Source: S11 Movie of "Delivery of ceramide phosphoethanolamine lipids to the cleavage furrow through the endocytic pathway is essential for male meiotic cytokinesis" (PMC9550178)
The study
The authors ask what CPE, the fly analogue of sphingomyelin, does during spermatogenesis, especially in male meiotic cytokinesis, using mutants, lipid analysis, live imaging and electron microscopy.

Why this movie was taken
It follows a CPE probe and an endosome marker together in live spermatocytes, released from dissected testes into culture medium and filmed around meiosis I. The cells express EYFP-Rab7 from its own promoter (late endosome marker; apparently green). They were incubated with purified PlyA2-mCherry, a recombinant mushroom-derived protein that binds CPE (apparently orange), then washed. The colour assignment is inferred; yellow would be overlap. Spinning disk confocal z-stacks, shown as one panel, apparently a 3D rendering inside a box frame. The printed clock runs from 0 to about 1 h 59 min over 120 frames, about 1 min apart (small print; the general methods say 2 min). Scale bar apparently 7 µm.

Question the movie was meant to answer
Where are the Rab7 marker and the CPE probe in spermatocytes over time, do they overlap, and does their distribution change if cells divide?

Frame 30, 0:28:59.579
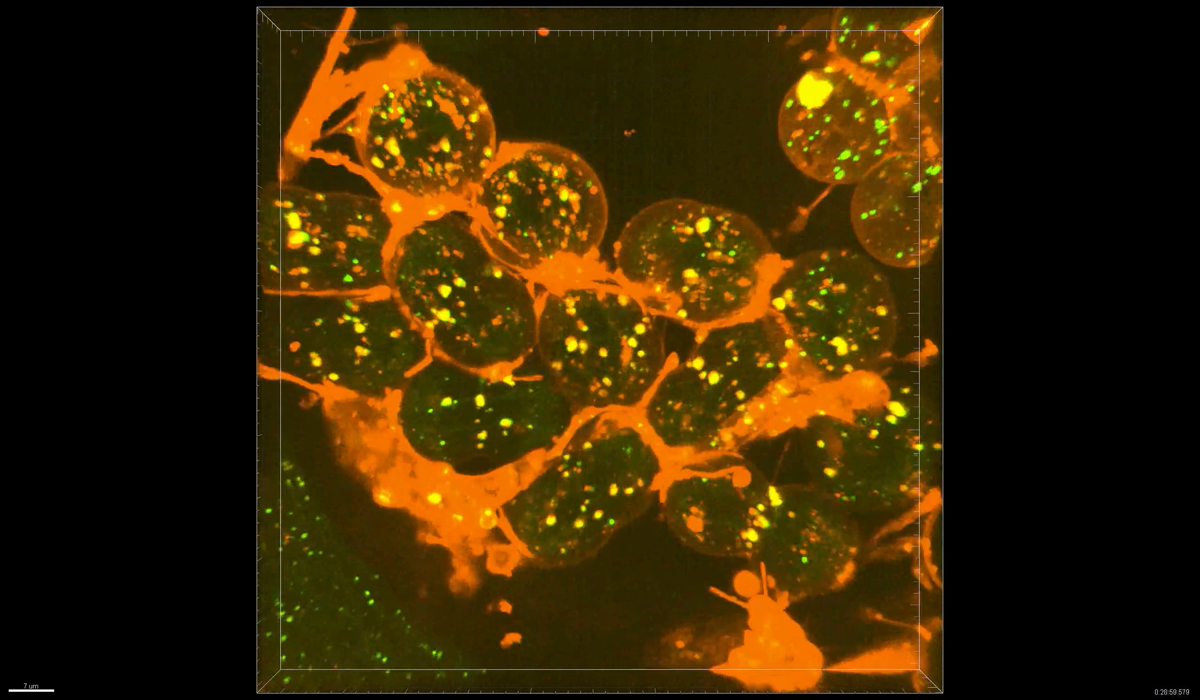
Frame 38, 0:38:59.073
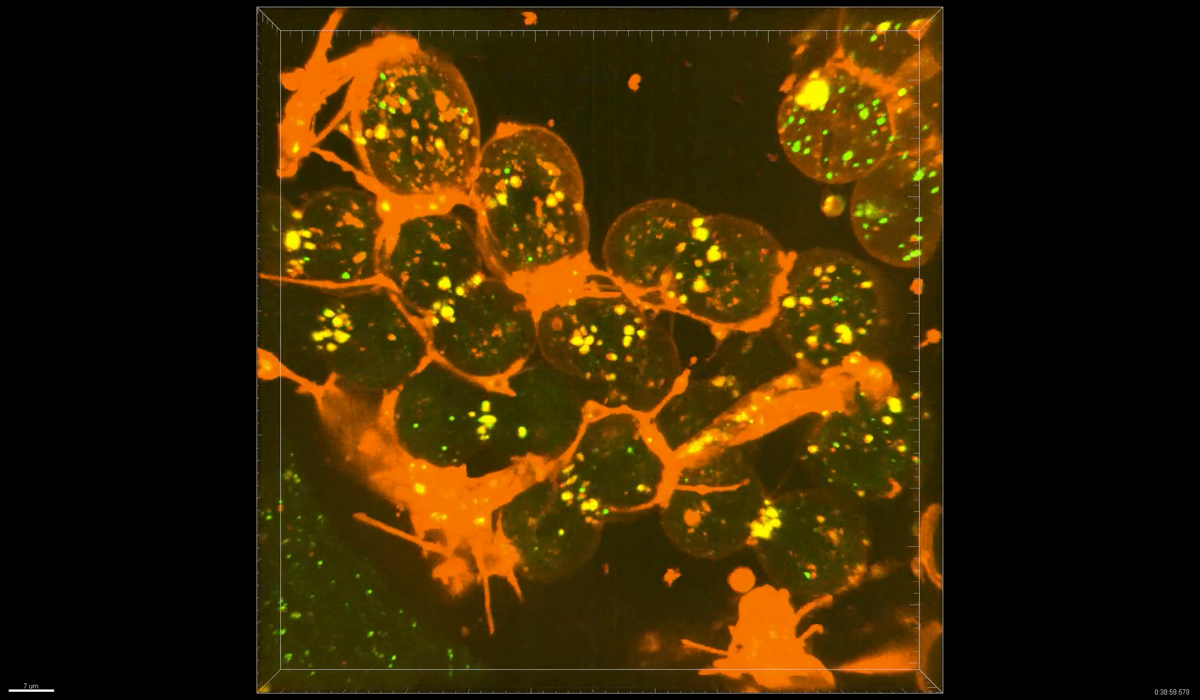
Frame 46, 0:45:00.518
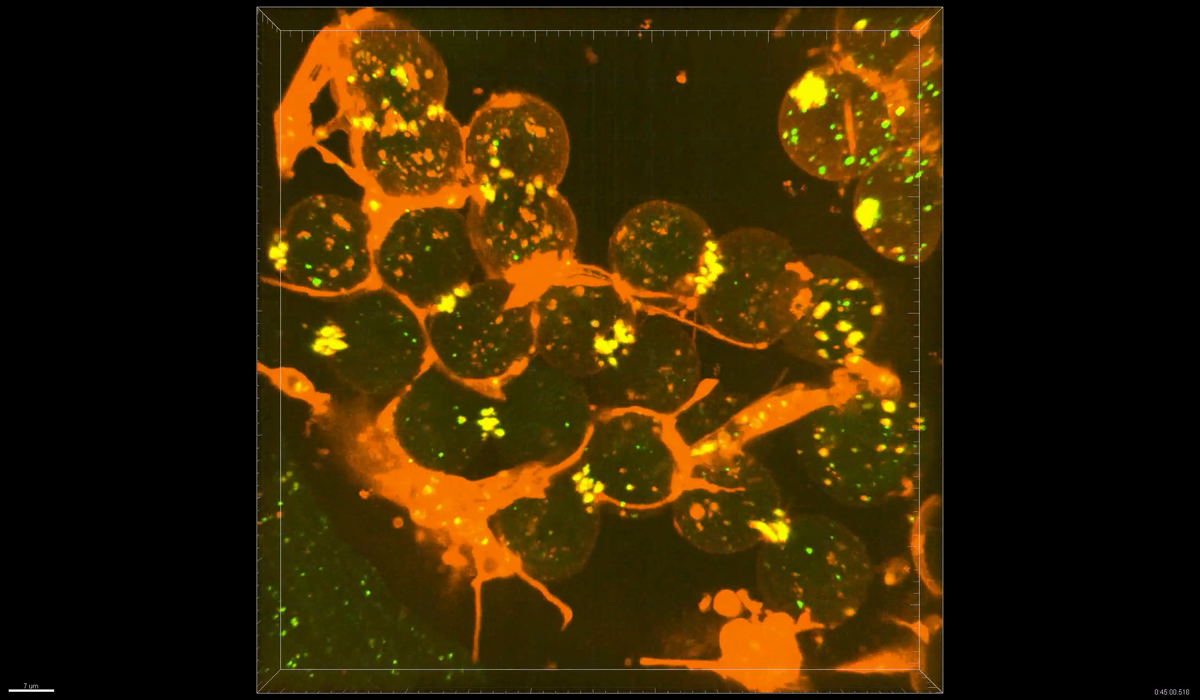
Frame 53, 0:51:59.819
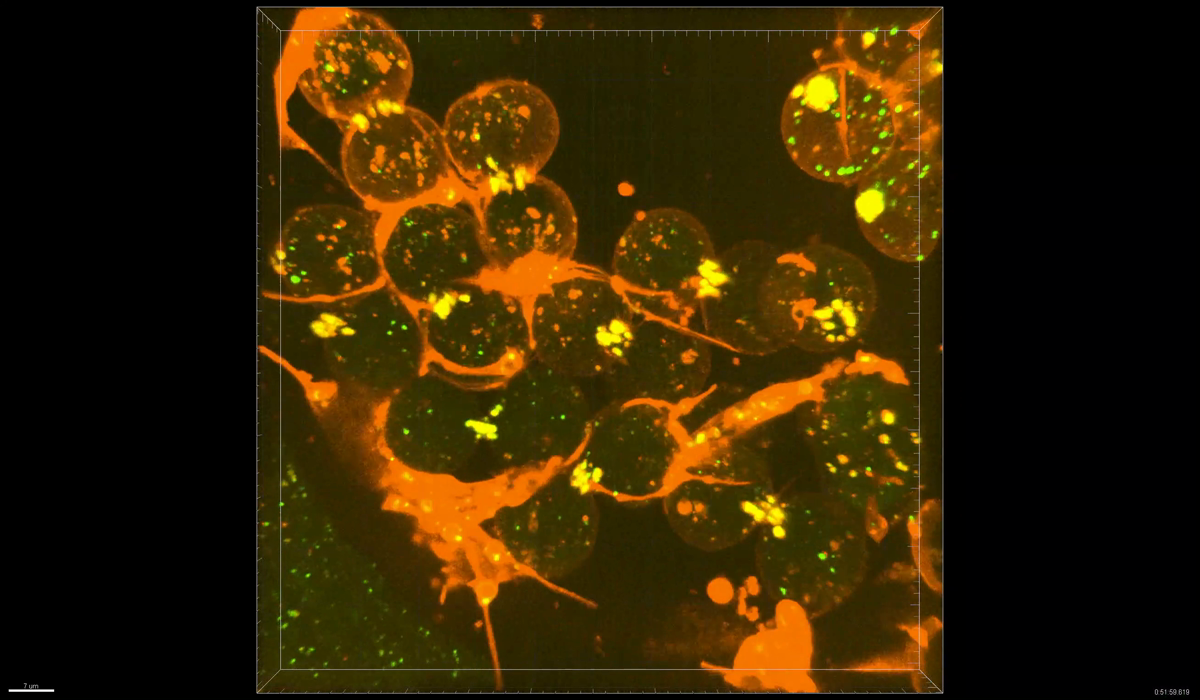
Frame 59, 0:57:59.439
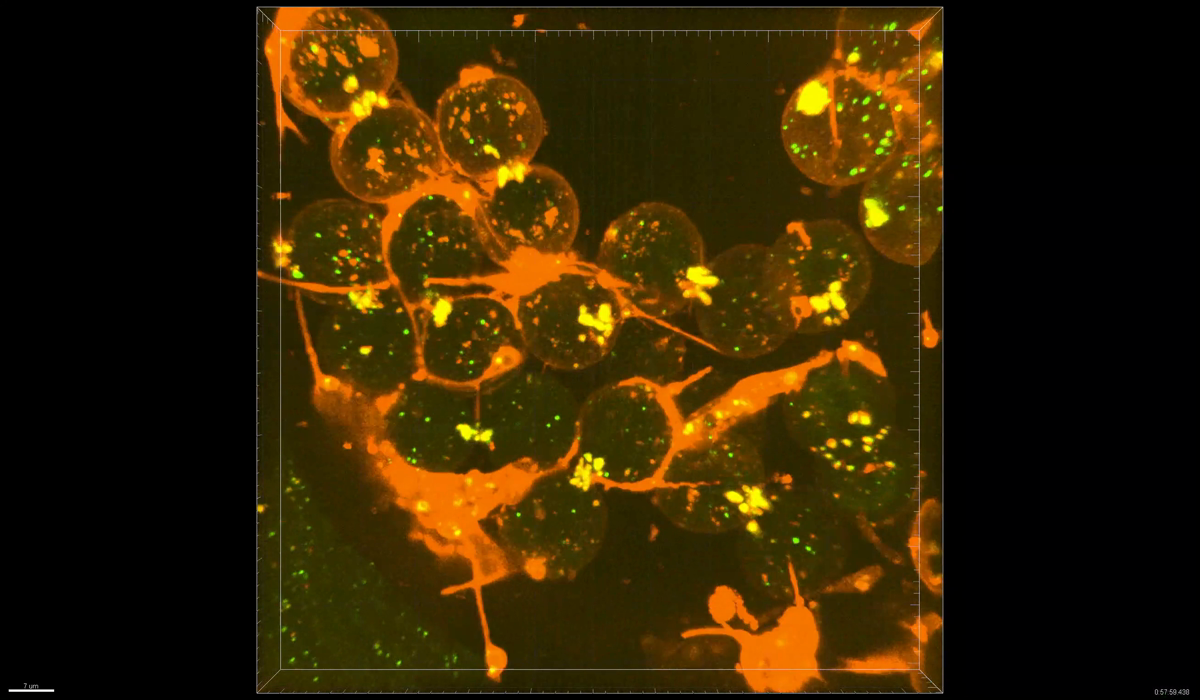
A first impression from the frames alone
Three-way sorting: only large Rab7 plus CPE-probe bodies reach the midzone, while probe-only and small Rab7-only compartments stay in the daughters. In the lowest right cell, large double-positive bodies gather at the waist. A comparably large probe-only body stays in one lobe for tens of minutes, and small Rab7-only puncta stay in the other. The uppermost daughters likewise keep many large probe-only vesicles. Size alone does not explain the exclusion, because big probe-only bodies are left out. A Rab7 signal alone does not appear sufficient, because small Rab7-only puncta are also left out. Inference: recruitment may depend on a maturation state, a particular Rab7 effector or CPE-rich late endosomal membrane, so the midzone would act as a sorting filter.

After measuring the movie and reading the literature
Only some endosomes gather where sperm-precursor cells divide
In six dividing fly sperm-precursor cells, large vesicles carrying both the late-endosome marker Rab7 and a lipid probe collected almost completely at the dividing waist, while equally large probe-only vesicles mostly stayed behind in the daughter cells.

The main test the claim needs, 3D tracking of vesicles with their identity known, cannot be run on this rendering. What follows is a 2D count in six dividing cells of one movie.

When these spermatocytes divide, their vesicles do not behave alike. Large bodies carrying both Rab7 and the CPE probe end up at the waist: 31 of 33 at frame 46 and 32 of 33 at frame 52. Equally large probe-only bodies mostly do not: 3 of 52 and 4 of 53. The direction is the same in six of six pairs, survives removal of elongated and rim objects, and exceeds label shuffling within pair and size class. Before division the same cells show far less contrast: 25-33% of double-positive area is central against 13-15% for probe-only. In the lowest-right cell the double-positive bodies converge between frames 26 and 30 while a large probe-only body stays in one lobe.

Several results limit this. Double-positive bodies already sit nearer the future midplane before division, so pre-positioning contributes. Some probe-only bodies do lie near the furrow, and others could hide in the cluster. Intermediate objects split. The third arm fails as a test: Rab7-only dots are 0 of 11 and 0 of 13, but about two per frame would be expected by area, and nearly all are too small to match. Fig 7B also shows a double-positive body far from the furrow.

On cause, the movie is silent. The paper argues against two proposed cues. Without Rab7, probe bodies still reach the furrow (S9M); without CPE, Rab7 bodies do. Dominant-negative Rab11 prevents it. A multivesicular, mature endosome class, for which Rab7 and probe are labels, is the best remaining explanation. Probe-only bodies may be early or recycling compartments, since probe also labels Rab4 and some Rab11 compartments; no marker here shows it.

The finding is partly in print. Fig 6G plots a higher furrow fraction for colocalized volume than for all probe volume. New here are the size match, the split-out probe-only class and the pre-division comparison. Selective recruitment of one endosome class to the central spindle is known from fly sensory organ precursors, where Sara level decides (PMC5467175). This is a new case of that kind, with a Rab7-positive class chosen. Rab4, Rab11 and Sara labelling in the original 3D stacks would test it.

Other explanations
1. Overlap/projection artefact. For: saturated projection; clusters hide probe-only bodies. Against: double-positive bodies are resolved singly before division, then leave the daughters; Fig 6A-C single slice and Fig 7B-C correlated EM show both signals on furrow endosomes. Whole effect 0.05; some inflation likely.
2. Probe-only bodies lie outside or on the cell surface. For: outside filaments were counted; depth unmeasured. Against: dropping elongated and rim objects leaves 3/35 versus 31/33; the big body stays in one lobe; S9A-C traces probe bodies away from the furrow. Top and bottom surface objects cannot be removed. Whole effect 0.1.
3. Size or brightness only. Refuted for double versus probe-only. Not excluded for Rab7-only versus double: 0.5 for that arm; S18 and S21 look size-sorted.
4. Pre-positioning: classes already sit differently around the spindle and furrowing carries the central ones together. For: 22/38 versus 36/96 in the midplane slab at frame 16. Against: only 25-33% of double-positive area is central then, 94-98% later. As sole cause 0.2; as a contributor likely.
5. Rab7 effector or CPE content as the necessary cue. Against: rab7 and cpes mutants. 0.05.

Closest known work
Nearest: PMC9550178 (source, opened): same cells, same preference in Fig 6G. Left as new: splitting out probe-only bodies, matching for size, per-cell counts and the pre-division comparison.
PMC5467175 (opened): in fly sensory organ precursors the high-Sara subset of Rab5 endosomes goes to the central spindle; low-Sara ones do not preferentially; Rab4, Rab5 and Rab7 endosomes are not all recruited unless Sara is overexpressed. Same: one endosome class selected. Differs: mitosis, cell type, and the selected class here is Rab7-positive.
Search results only, not opened: PMC4006750 (GOLPH3/Rab11 at the cleavage site, fly spermatocytes), PMC11050551 (COPII foci at poles, not furrow), checks.

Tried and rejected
First segmentation missed objects and mislabelled lime puncta; replaced. A time course returned no output; redone to frame 60 on one cell. Later dispersal of clusters is visual only. S18 and S21 were gridded for counting but not counted, because cell outlines are not visible enough to assign puncta to cells. The claim that Rab7-only puncta are actively excluded is dropped: chance and size are not excluded. 3D tracking is impossible from the rendering. Literature searches found no report of this sort; they cover open-access titles and abstracts only.

